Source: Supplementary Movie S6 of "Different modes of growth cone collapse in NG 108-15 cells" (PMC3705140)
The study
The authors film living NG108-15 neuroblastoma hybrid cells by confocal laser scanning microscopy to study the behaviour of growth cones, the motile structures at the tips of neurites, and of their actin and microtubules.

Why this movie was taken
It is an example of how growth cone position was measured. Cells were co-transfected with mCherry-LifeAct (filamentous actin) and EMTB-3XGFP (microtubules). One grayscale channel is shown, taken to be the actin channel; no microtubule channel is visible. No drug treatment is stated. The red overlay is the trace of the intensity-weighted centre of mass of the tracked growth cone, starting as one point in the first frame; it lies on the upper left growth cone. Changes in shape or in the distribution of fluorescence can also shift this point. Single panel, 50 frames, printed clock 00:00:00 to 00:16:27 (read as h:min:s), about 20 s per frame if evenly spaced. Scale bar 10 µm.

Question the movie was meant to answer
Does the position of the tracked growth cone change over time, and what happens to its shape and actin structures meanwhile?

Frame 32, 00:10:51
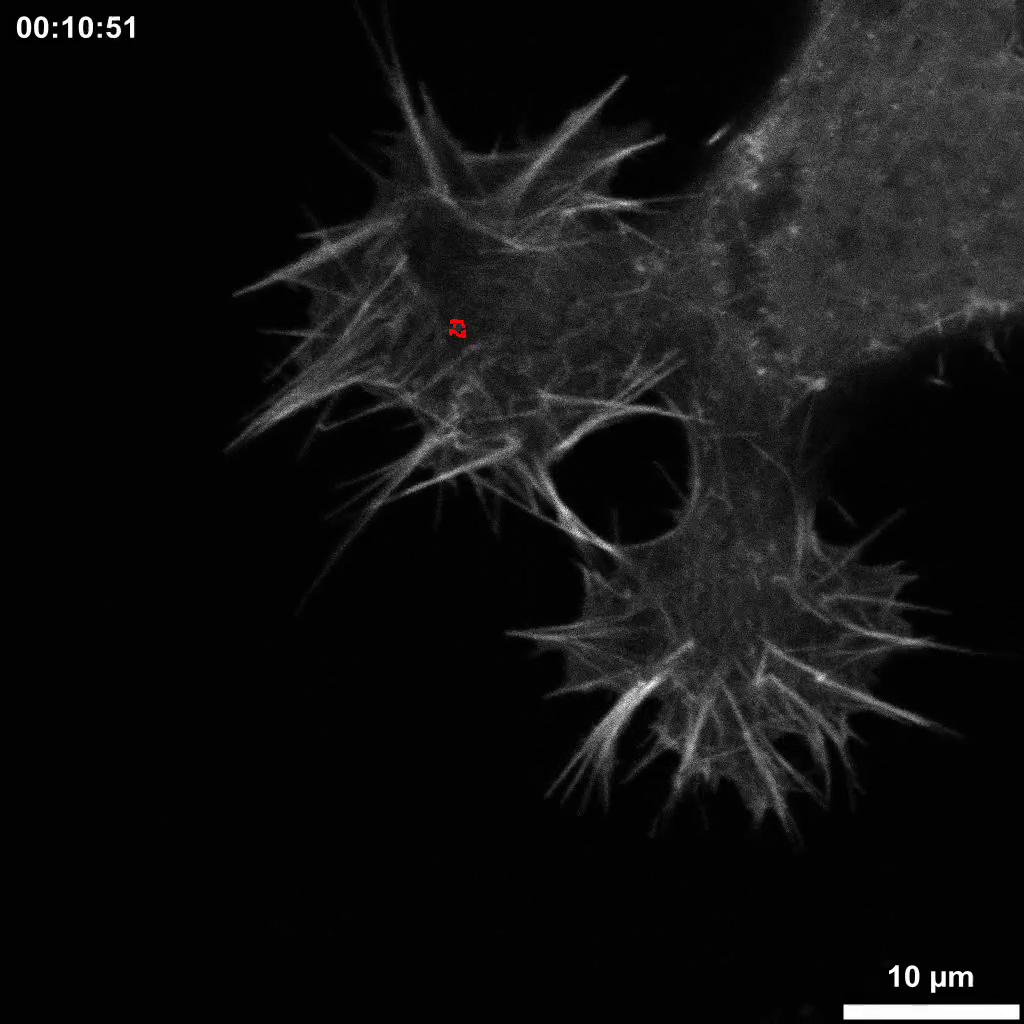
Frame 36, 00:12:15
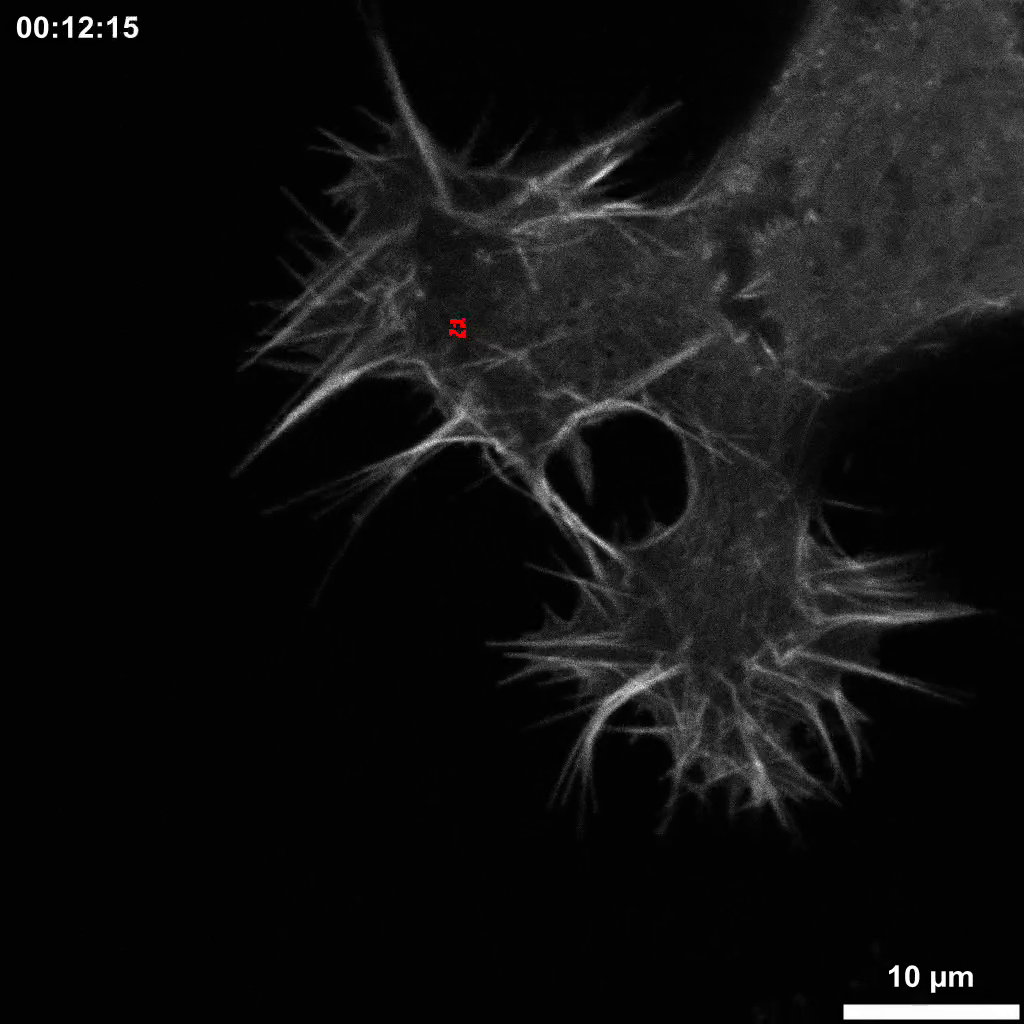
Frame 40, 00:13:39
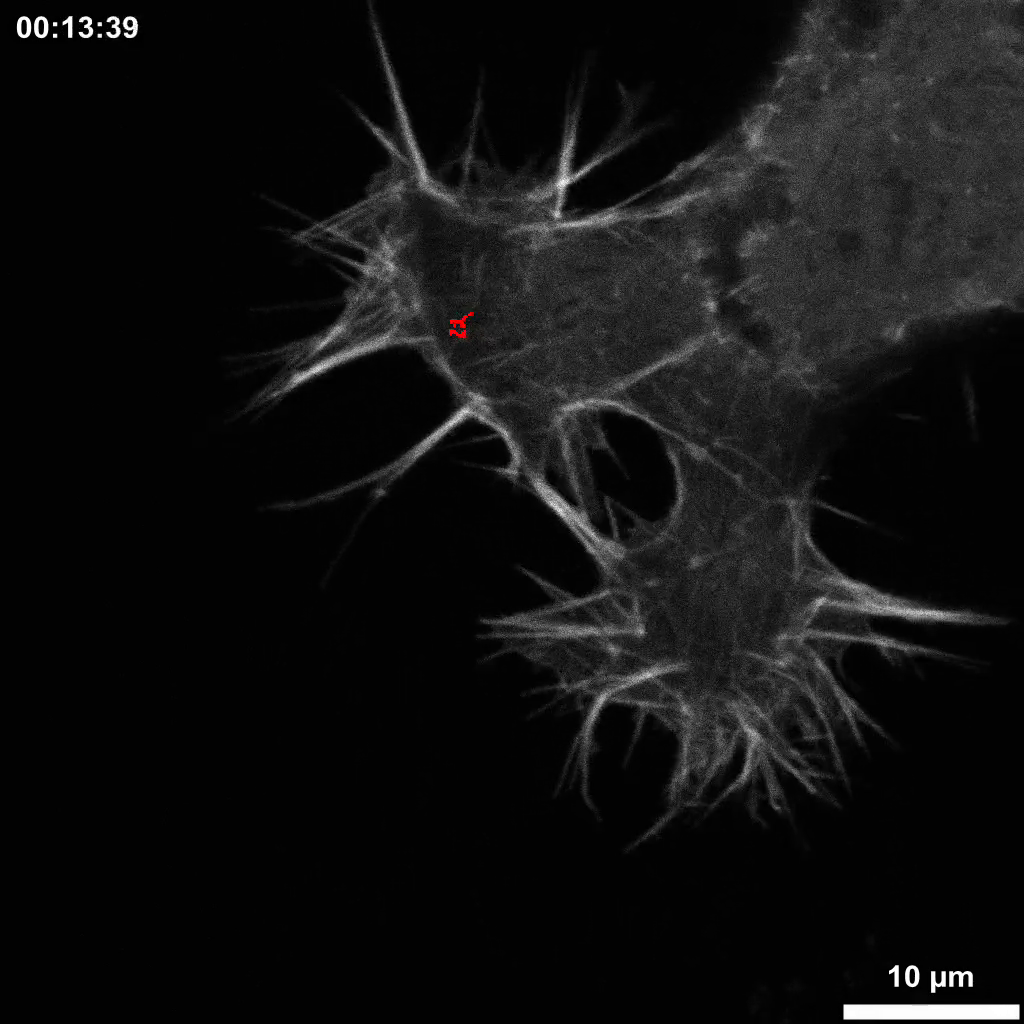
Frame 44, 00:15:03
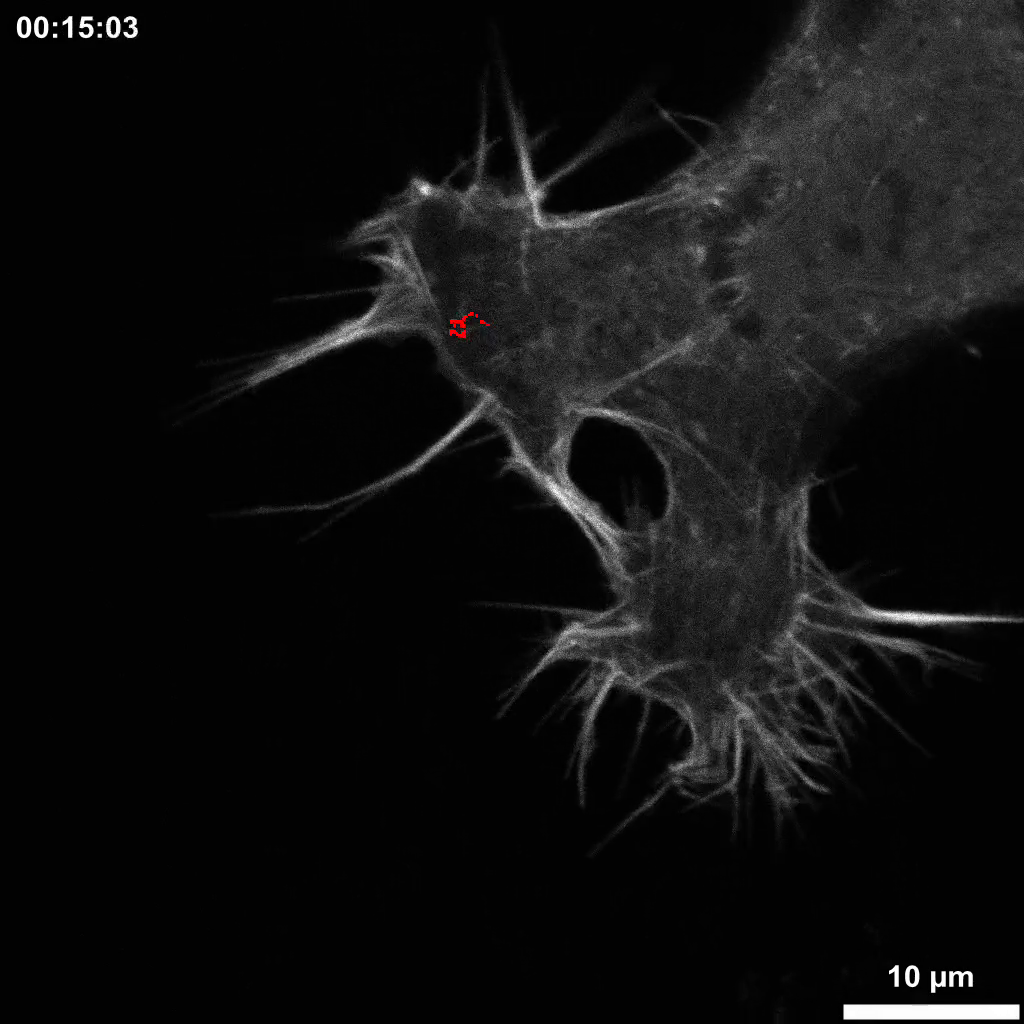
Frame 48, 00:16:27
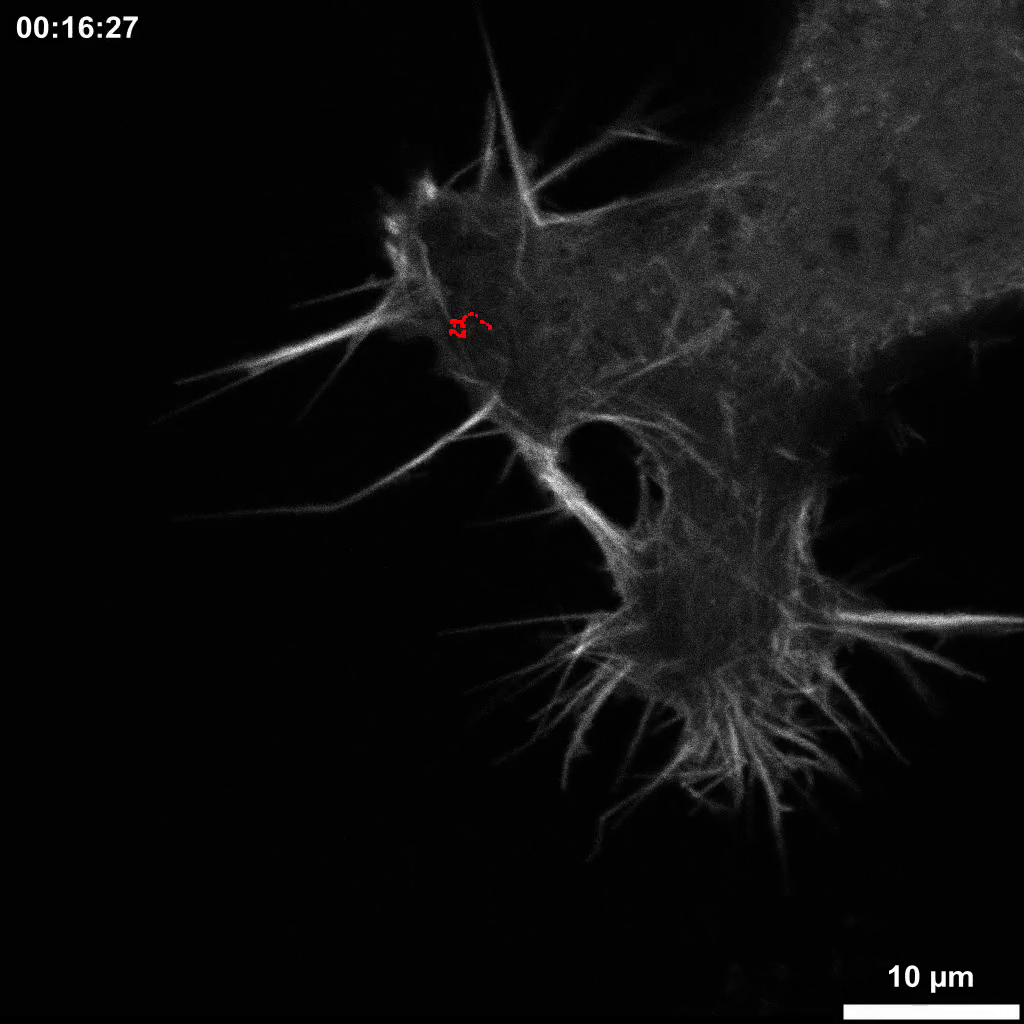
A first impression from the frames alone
The opening shrinks by strut-and-zip: spikes span it, then merge into the cable side. Seen: one spike hangs into the opening from its neurite-side rim by frame 36. It lengthens in frames 37-39. By frames 40-41 two near-parallel struts span much of the hole next to the cable, and by frames 42-44 they have merged into the cable side, leaving a smaller, smooth, actin-lined opening. By frames 46-48 further spikes project from the rim on the sister side. The notes describe shrinkage and merging, but not that the hole is cut off in slices. A purse string alone should shrink the whole rim smoothly, whereas here filopodia bridge a slice that is then annexed. Inference: two processes of one cell may join by filopodial bridging and lateral zipping, building the thick cable in steps. Veil filling between the struts is not clearly resolved.

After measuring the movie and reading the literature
Nerve-cell spikes close a gap piece by piece
In one filmed cell, a gap between two of its arms shrank in two bursts separated by a pause, and during both bursts thin spikes crossed part of the gap and the space around them filled with actin-containing material; whether the spikes cause the filling was not tested.

One NG108-15 cell sends out two neurites whose growth cones are joined by a filopodial cable, so that the arms, the cell body and the cable enclose a dark opening. The first reader said that this opening shrinks by spikes crossing it and merging into the cable side. That sequence is real. A tapering spike grows from the upper rim in frames 34-36, touches the cable at 37, is joined by a second strut at 39-40, and by 41 the pair forms a panel that compacts into the cable corner. A further slice starts on the sister side in frames 44-48, with little area lost.

The area trace adds what the stills could not. The opening holds near 60 µm², drops to about 35 in frames 23-28, holds for about 2.5 min, drops to about 17 in frames 35-40, and holds again. Both large drops, 2 of 2, go with spikes crossing the opening. The first is outside the reader's window: filopodia from the left growth cone cross the top and the lattice fills, with about 85% of the loss in that sector. In the second, the slice between strut and cable goes from 0 to 99% covered in five frames and reaches the brightness of the neighbouring neurite sheet. Veil filling, which the reader left open, is supported in the actin channel only.

Several results go the other way. More than half of the second drop, by sector, is elsewhere on the rim. The opening then shifts left and reopens over part of the gained ground. The first drop starts before a spike reaches the far rim, the opening also shrank in frames 1-12 with no bridge identified, and some spikes are followed by no filling. The cable was present long before these struts, so the idea that zipping builds it is weak.

The best reading is filopodium-guided filling combined with general spreading of the arms (about 55%). Cause is untested: the movie has no perturbation, membrane marker or z-stack. Spikes as ordinary decoration of spreading arms is the main rival, then the paper's fold collapse. A purse string alone does not fit.

Another movie (S3) shows a smaller notch bridged and filled, but 0 of 5 opened movies have the same geometry, so this is one opening in one cell. The paper uses S6 only as a tracking example and the parts read do not mention the opening. Strut-then-sheet covering of holes is known from platelets, and self-sealing of holes from endothelium. I rate it a new case of a known kind, of modest interest.

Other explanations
1) General spreading or merging of the two neurite arms, with spikes as the ordinary leading decoration of an advancing edge: about 28%. For: the neck broadens, the right rim advances in frames 35-45, loss starts before contact, loss in frames 1-12 without identified bridging. Against: two sharp drops with a plateau, the first about 85% confined to the spiked sector.
2) The paper's fold collapse: free filopodia fold laterally and merge into an actin frame without sheet filling: about 10%. For: the same movie is the authors' fold-collapse tracking example and struts do merge sideways. Against: signal between struts reaches sheet level before merging, and spikes newly extend into the opening.
3) Purse-string contraction alone: about 4%. Against: non-concentric loss, plateau, slight re-expansion. A contractile share is not excluded; the rim is actin-lined.
4) Out-of-plane struts or sheet, focus or display artefact: about 3%. Against: the slice reaches sheet-level signal with no frame jump. One plane without a membrane marker cannot exclude overlap in z.

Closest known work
Nearest opened: PMC4776100: spreading platelets extend filopodia over or between micro-holes in the substrate, then lamellipodia form between the filopodia and cover the holes, completely or not. Same: strut first, sheet second. What is left as new: the opening is enclosed by two arms of one neuron-like cell, and its area falls in two bursts with a pause.
PMC3705140 (opened; source): lateral merging and folding of filopodia onto an edge in the same cells. Differs: no two-armed opening, no filling between struts described in the parts read.
PMC8185649 (opened, passages): endothelial cells seal transcellular holes, with the WAVE complex at saddle-curved edges. Same: one cell closes a hole in itself. Differs: no filopodial slicing in the passages read.
Abstract only: PMC5490010 (actomyosin cable around transcellular tunnels); PMC5478281 (axon shaft zippering); PMC4309897 and PMC4510701 (epithelial gap closure by cable and crawling).
Seven searches gave no paper on filopodial slicing of a hole between sister neurites; open-access titles and abstracts only. Self-contact fusion in single cells is a lead from memory and its search found nothing. Filling of veil between filopodia is established growth cone behaviour (established knowledge).

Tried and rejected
Display or frame artefact: smooth bleaching, no repeats except frames 49-50, no jump at the steps. Threshold artefact: steps survive four thresholds and closing of thin gaps. Smooth decline: line, quadratic and cubic fit worse than two steps. 'Slices are cut off but stay empty': rejected by the filling measurement. 'All loss in the second step is strut-driven': rejected by the sector split. 'Annexed ground is kept for good': rejected, the opening moves back over part of it. 'Loss always waits for contact': rejected, the first drop begins before contact. The sister-neurite reference box in a check partly overlapped the opening, so the one in a check was used. The S3 hole list is crude and supports only what is seen by eye.

